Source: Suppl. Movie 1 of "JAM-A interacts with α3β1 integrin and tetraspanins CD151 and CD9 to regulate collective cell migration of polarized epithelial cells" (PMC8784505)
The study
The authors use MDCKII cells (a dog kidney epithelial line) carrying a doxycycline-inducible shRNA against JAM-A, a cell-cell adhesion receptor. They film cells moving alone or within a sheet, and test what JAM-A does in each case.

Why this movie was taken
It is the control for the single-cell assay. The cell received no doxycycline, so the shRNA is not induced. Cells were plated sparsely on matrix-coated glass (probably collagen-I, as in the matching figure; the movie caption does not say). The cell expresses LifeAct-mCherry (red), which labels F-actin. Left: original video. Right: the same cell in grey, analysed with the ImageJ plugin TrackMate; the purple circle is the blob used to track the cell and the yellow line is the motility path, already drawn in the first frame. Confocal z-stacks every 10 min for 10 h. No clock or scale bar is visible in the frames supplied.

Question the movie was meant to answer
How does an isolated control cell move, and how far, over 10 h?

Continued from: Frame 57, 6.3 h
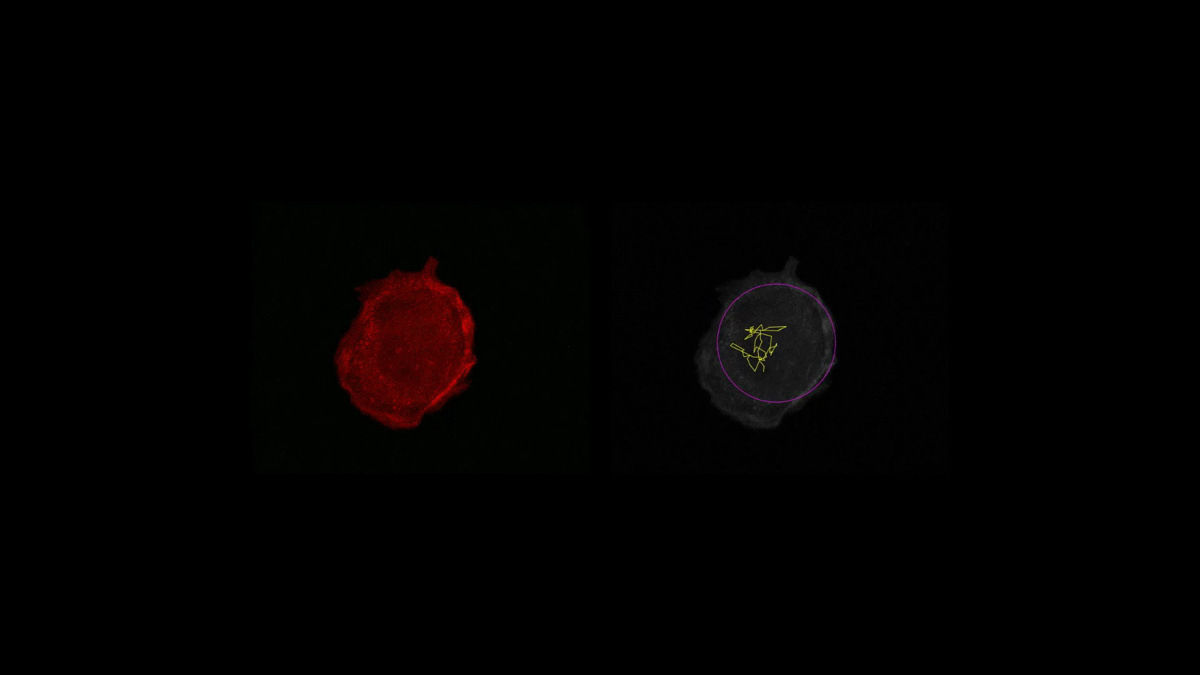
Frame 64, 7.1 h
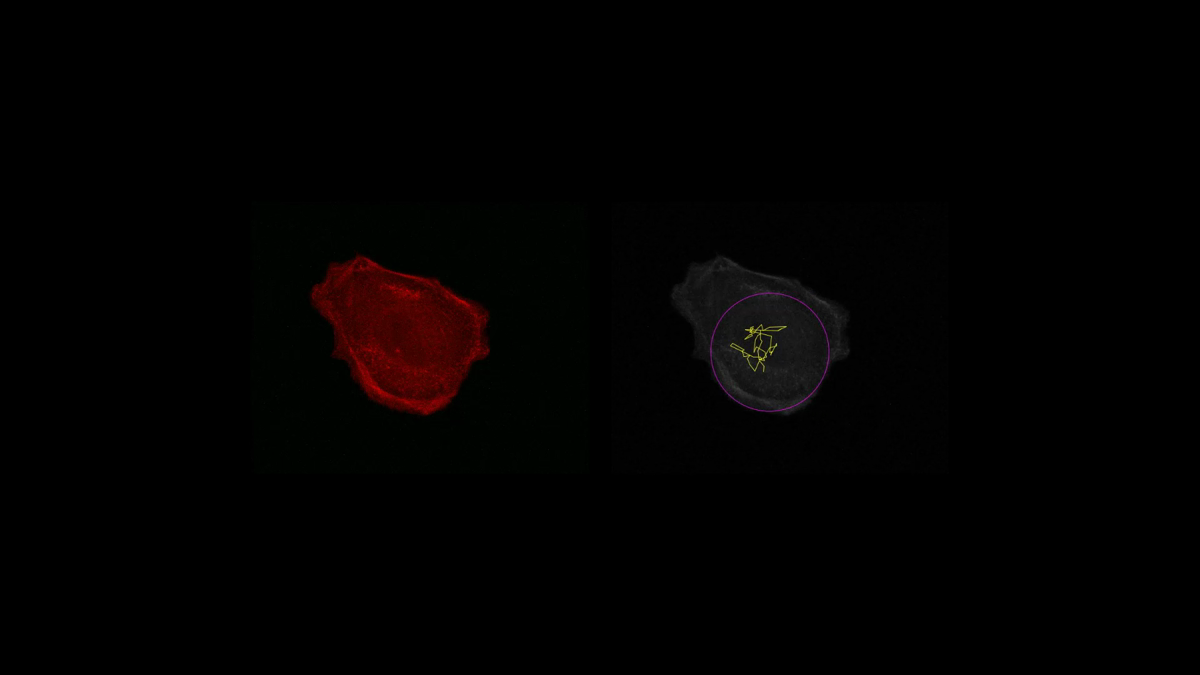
The cell breaks its round symmetry and stretches again, growing from two upper corners while the opposite margin contracts. The last strong cable, on the lower flank, goes first: by 6.4 h a small sheet has passed it and only diffuse mesh remains, consistent with growth dismantling unloaded cables. The upper spike and ragged sheet become two corners joined by a concave F-actin bundle. By 6.7 h one corner has lengthened into a process with a thin lobe beside it, and by 7.1 h this is a broader, ruffled front. A second lobe spreads past the opposite flank's bundle, leaving thin strands that fade. The edge between these growth sites is now long and cable-lined, probably under renewed tension.

Meanwhile the lower end draws in and narrows behind a thickening actin arc, probably a myosin II-driven rear. The body follows: the dim, probably nuclear region and the outline's centre both shift about a tenth of a cell length toward the upper growth. The region now lies mostly above a small central actin spot that it earlier surrounded and that itself moves little. The tracked centre instead moved less than a tenth of a cell length, mostly before 6.4 h and away from the new front, so here its path has the wrong direction. The cell has front-rear shape and is making real, if slow, headway.

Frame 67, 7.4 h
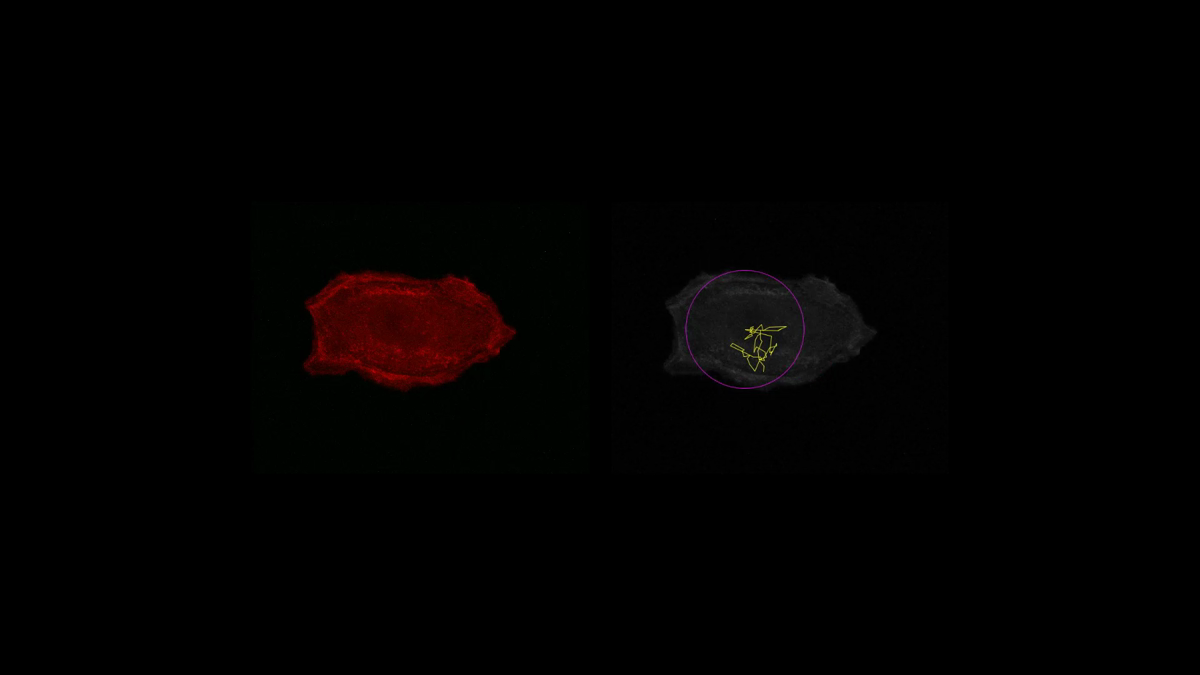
The cell abandons its brief front-rear shape and stretches along an axis between its two former growth sites, so what I called a myosin II-driven rear becomes merely one flank. That lower margin drew in fastest by 7.3 h, when its curved actin arc had become a straighter bundle with a ragged sheet beyond it, suggesting contraction and renewed growth side by side.

The ends then remodel separately. One ruffled end advances steadily and tapers to a point by 7.4 h. At the other, the process sharpens, then its tip draws back slightly as a second corner shoots out below it; the concave, actin-lined edge between them is probably under tension. A sheet also passes part of the upper cable, which has become a more diffuse rim.

The tracked centre shifts by nearly a fifth of a cell length, mostly in one jump at the end, yet the small actin spot stays put and the outline's centre hardly moves. The probable nuclear region shifts less than a tenth of a cell length, toward the upper flank, continuing its earlier drift as the lower margin withdraws. With the ends pulling apart, the main change is elongation, and the round tracking blob overstates travel.

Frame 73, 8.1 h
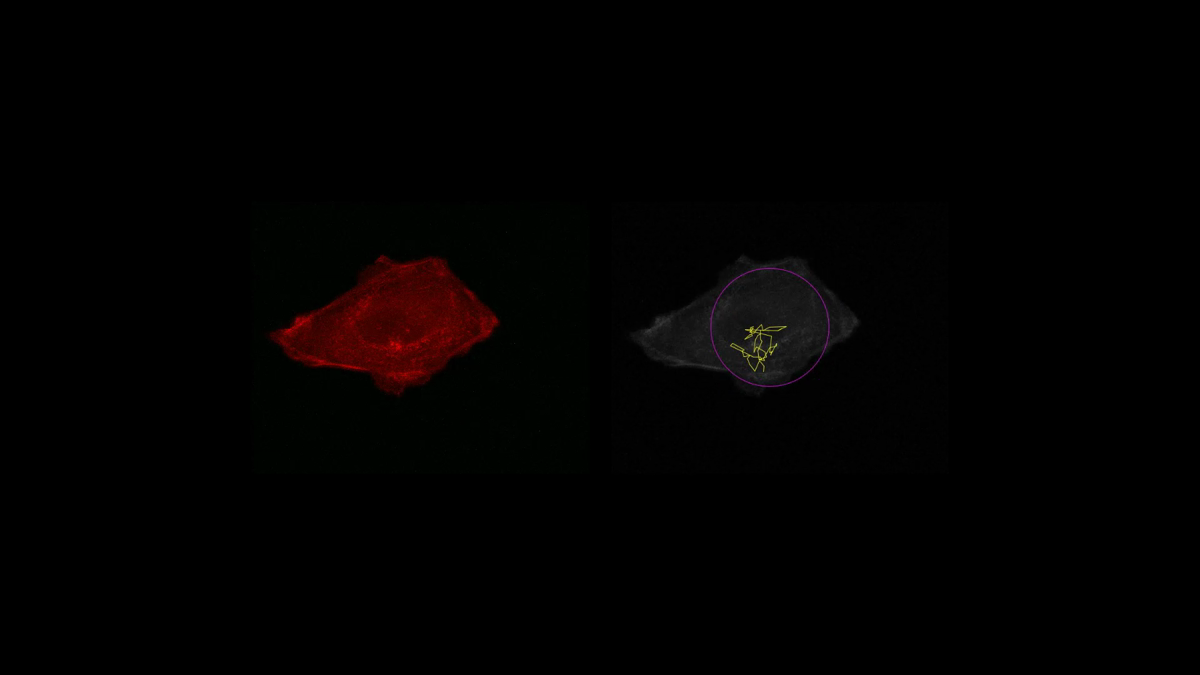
The cell comes closer to directed crawling than in most earlier intervals: one end advances while the other withdraws. The upper corner of the two-cornered end collapsed by 7.6 h, and the lower corner then lengthened steadily into a tapering process. The opposite tip extended slightly at first, then drew back from about 7.8 h, probably as adhesions released. Overall length therefore changed little after 7.6 h.

A straight, tightened F-actin bundle runs along the process's lower flank, probably carrying tension. The paired upper cables dissolved into diffuse mesh as the margin expanded, fastest after 8.0 h, when a thin sheet and two corners emerged. The lower sheet also lengthened into a pointed lobe, so sideways growth again competes with the front.

The tracked centre moved about an eighth of a cell length away from the advancing process, while the probable nuclear region stayed nearly in place. The blob is probably following the wider body, so its track misrepresents direction here. A bright actin cluster beside that region appears only at 8.1 h; its nature is unclear.

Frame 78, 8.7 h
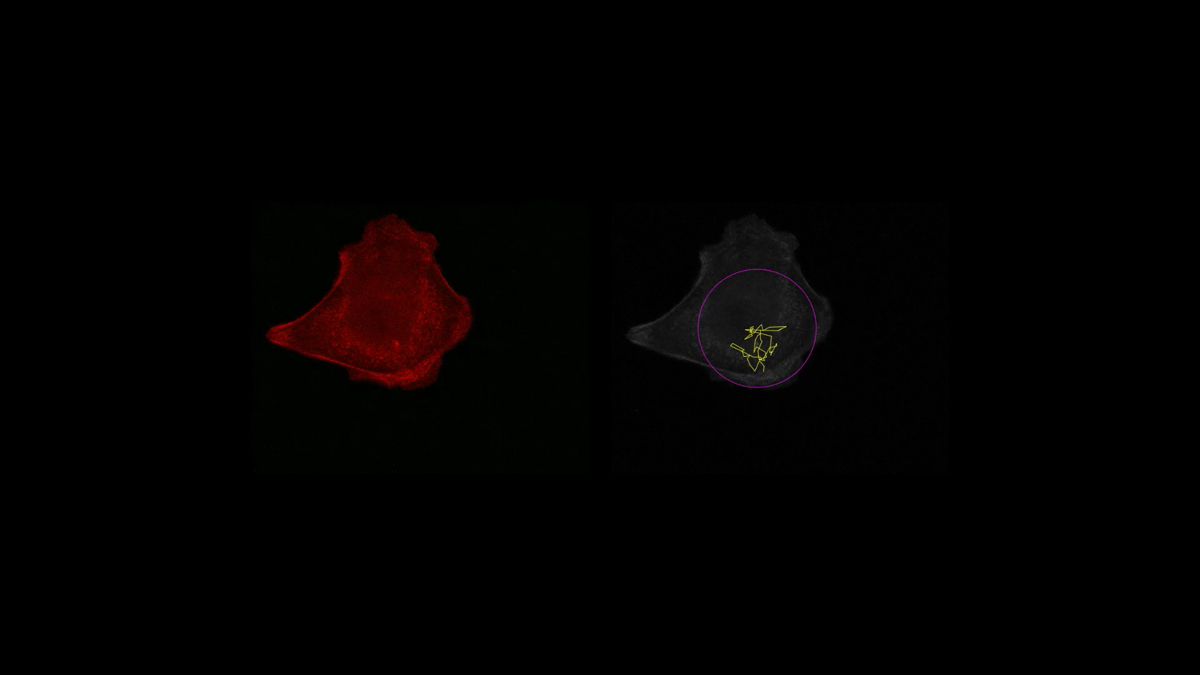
The cell drops its near-crawling axis and turns its growth sideways, building a broad front on the upper flank while the former leading process becomes an anchor. That process barely lengthens; its ruffled tip narrows to a point where two F-actin bundles converge, probably at firm adhesions under tension. The directed crawling I suggested at 8.1 h was therefore not sustained.

At the new front, a small lobe first appears beside one upper corner while the cable between the corners persists. By 8.4 h a ragged sheet has pushed past it and only diffuse mesh remains, again consistent with disassembly once growth passes. The sheet then broadens and ruffles, advancing about a fifth of a cell length overall, as its flanks become concave and bundle-lined.

The end opposite the process keeps withdrawing, more slowly later, and rounds off. A sheet also spreads on the lower side, directly opposing the new front. The tracked centre moves only about a twentieth of a cell length, not toward that front: the cell again mostly reshapes.

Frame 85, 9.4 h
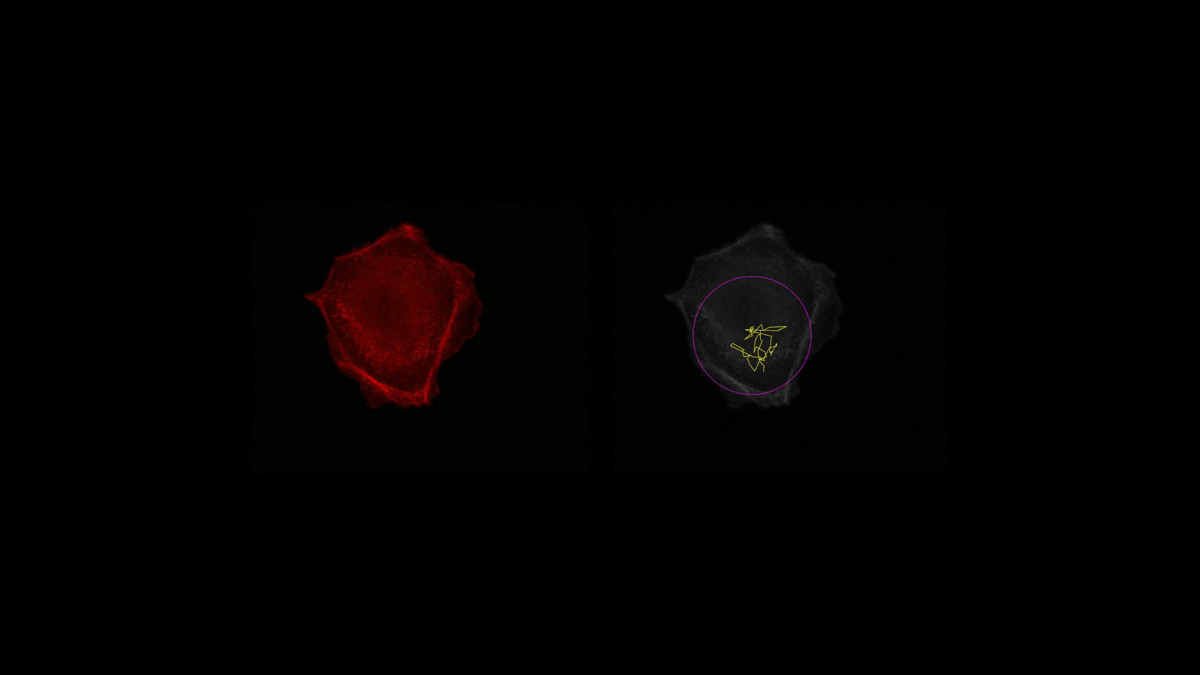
The cell loses its anchor and becomes compact and many-cornered. The process tip, where I inferred firm adhesions, had held its place for roughly 40 minutes and now gives way. It recoils fastest between 8.8 and 9.0 h, probably as those adhesions release while the converging F-actin bundles pull. A small lobe appears beside the retracting flank; by 9.2 h a new corner with a bundle-lined edge sits there, and by 9.4 h it bears a spike.

The upper front meanwhile advances a little further, narrows by 9.2 h and then draws back, failing as earlier fronts did; around 9.0–9.2 h its tip meets the edge of the imaged field, so its full reach and exact shape there are unknown. The opposing lower sheet extends until 9.3 h, then shortens. In the last ten minutes a broad, thin sheet spreads beyond a long bundle on the flank opposite the lost process, probably renewed Arp2/3-driven growth. Release on the opposite side may have favoured it, but it starts well after the main recoil.

The tracked centre moves only about a twentieth of a cell length: the cell mostly reshapes in place.

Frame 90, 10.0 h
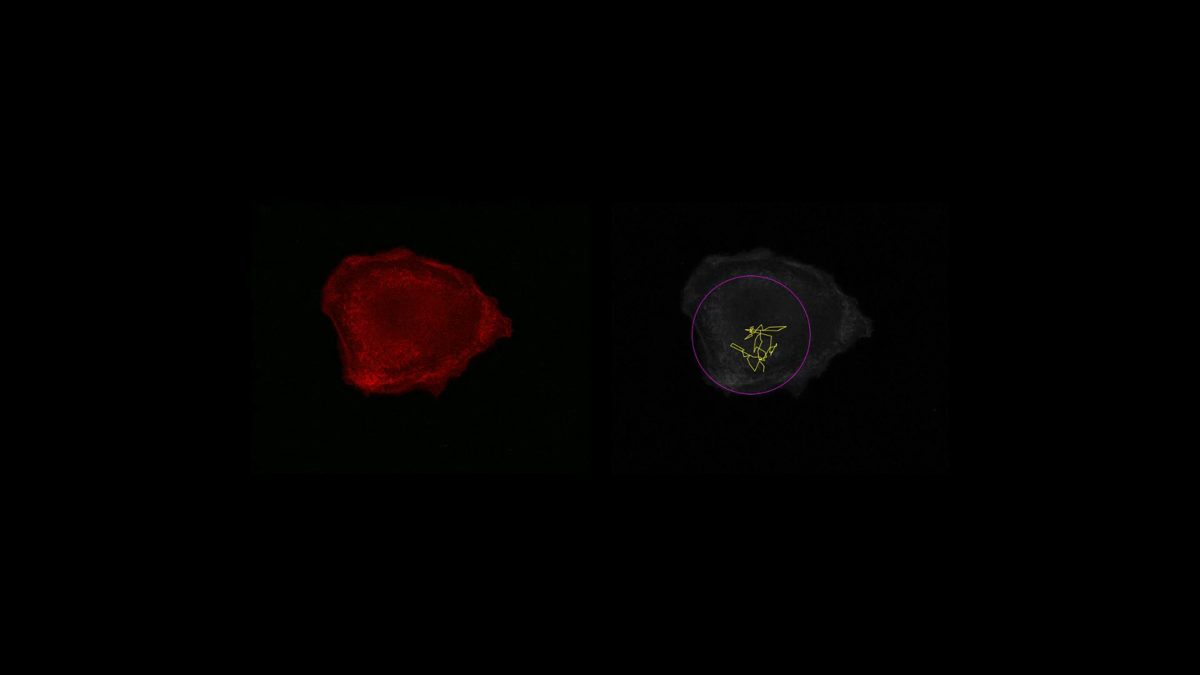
The cell ends the movie by trading its many corners for one axis, growing toward the flank with the new sheet. That sheet had already spread past the flank's long F-actin bundle by 9.4 h; the bundle then faded to thin strands by 9.7 h, with the edge nearly still while diffuse actin filled the sheet. As at earlier cables, growth comes first and fading follows, here within about ten to fifteen minutes. The margin then split into lobes; one lengthened after 9.7 h into a blunt, actin-rich process, while the neighbouring upper corner drew in to a bundle-lined side. The opposite spike withdrew mainly in the last ten minutes and rounded off, probably as its adhesions let go. The upper tip also kept retracting.

The tracked centre ends almost where it began the interval, although the outline's centre, and slightly the probable nuclear region, shift toward the process. Over 10 h the whole track spans only a little over a third of a cell length. This control cell protrudes vigorously but keeps no front for long, so it travels little; JAM-A's role needs the knockdown comparison.

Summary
This isolated kidney epithelial cell keeps building fronts but lets each one fail. Thin sheets, probably driven by Rac and Arp2/3, push out, then narrow into corners joined by concave, F-actin-lined edges, probably under myosin II tension. Without a lasting front, polarity keeps swinging. One protrusion dominates at 1.0 h and a broad front forms by 3.0 h, but it becomes one side of a three-cornered cell by 3.6 h. New axes follow at 4.0 and 5.4 h. By 6.3 h the cell is nearly round with most straight cables gone, then it stretches between two ends by 7.4 h. Near 8.1 h one end advances as the other withdraws, yet the cell body hardly moves; the leading process holds for about 40 minutes and recoils by 9.0 h. The cell ends with one new process. Beneath these shape changes the body wanders. Its probable nuclear region moves about 0.4 of a cell length one way by 2.6 h, returns part of the way by about 5.3 h, then moves about 0.3 in a third direction between 5.7 and 7.4 h.

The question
Partly answered. This cell moves by unsteady, multipolar protrusion, with steps that partly cancel. The tracked centre travels about 2.6 starting cell lengths of path but ends a quarter of a cell length from its start, and the whole track spans a little over a third. The outline's centre gives a similar net shift, about 0.3, and opposite margins moved the same way, so the small displacement is real. The finer track is unreliable: the blob sits off-centre in an elongated cell, and at 3.0–3.6 and 6.3–7.1 h it moved against the cell body. Much of its path is therefore shape change. Without a scale bar I cannot give micrometres. The paper's companion JAM-A-depleted cell ranged over about 1.5 of its own starting length, but one cell of each kind cannot establish an effect.

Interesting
First, the cell's footprint grows by about 60% between 0.0 and 10.0 h as thick cables give way to mesh. Summed LifeAct signal rises by about a fifth, so net bleaching alone does not explain the dimmer cables, although changes in cell thickness also affect brightness. The cell may still be spreading, or contractility may be falling. I am fairly sure of the growth, less of the cause. Track area and phospho-myosin light chain in many cells, with traction force microscopy.

Second, side cables often fade after a sheet passes them (4.0, 5.4, 6.4, 9.7 h). Near the end the order is clearest: the sheet spreads by 9.4 h and the cable fades by 9.7 h. Loss of tension may dismantle cables, but a frame every 10 min cannot exclude that weakening began first. Image LifeAct with myosin and paxillin every few seconds, and cut cables by laser.

Third, the probable nuclear region stays nearly still while ends stretch (2.2–3.0, 3.7–4.0, 7.4–8.1 h), but moves when a far end lets go (3.0–3.6 h) or a margin withdraws (6.3–7.4 h). Release of the rear may therefore set the body's travel more than protrusion does. I am moderately sure, since no nuclear marker is present. Label nuclei and adhesions, track them against the outline, and release one end by laser; disrupting LINC complexes would test nuclear coupling.

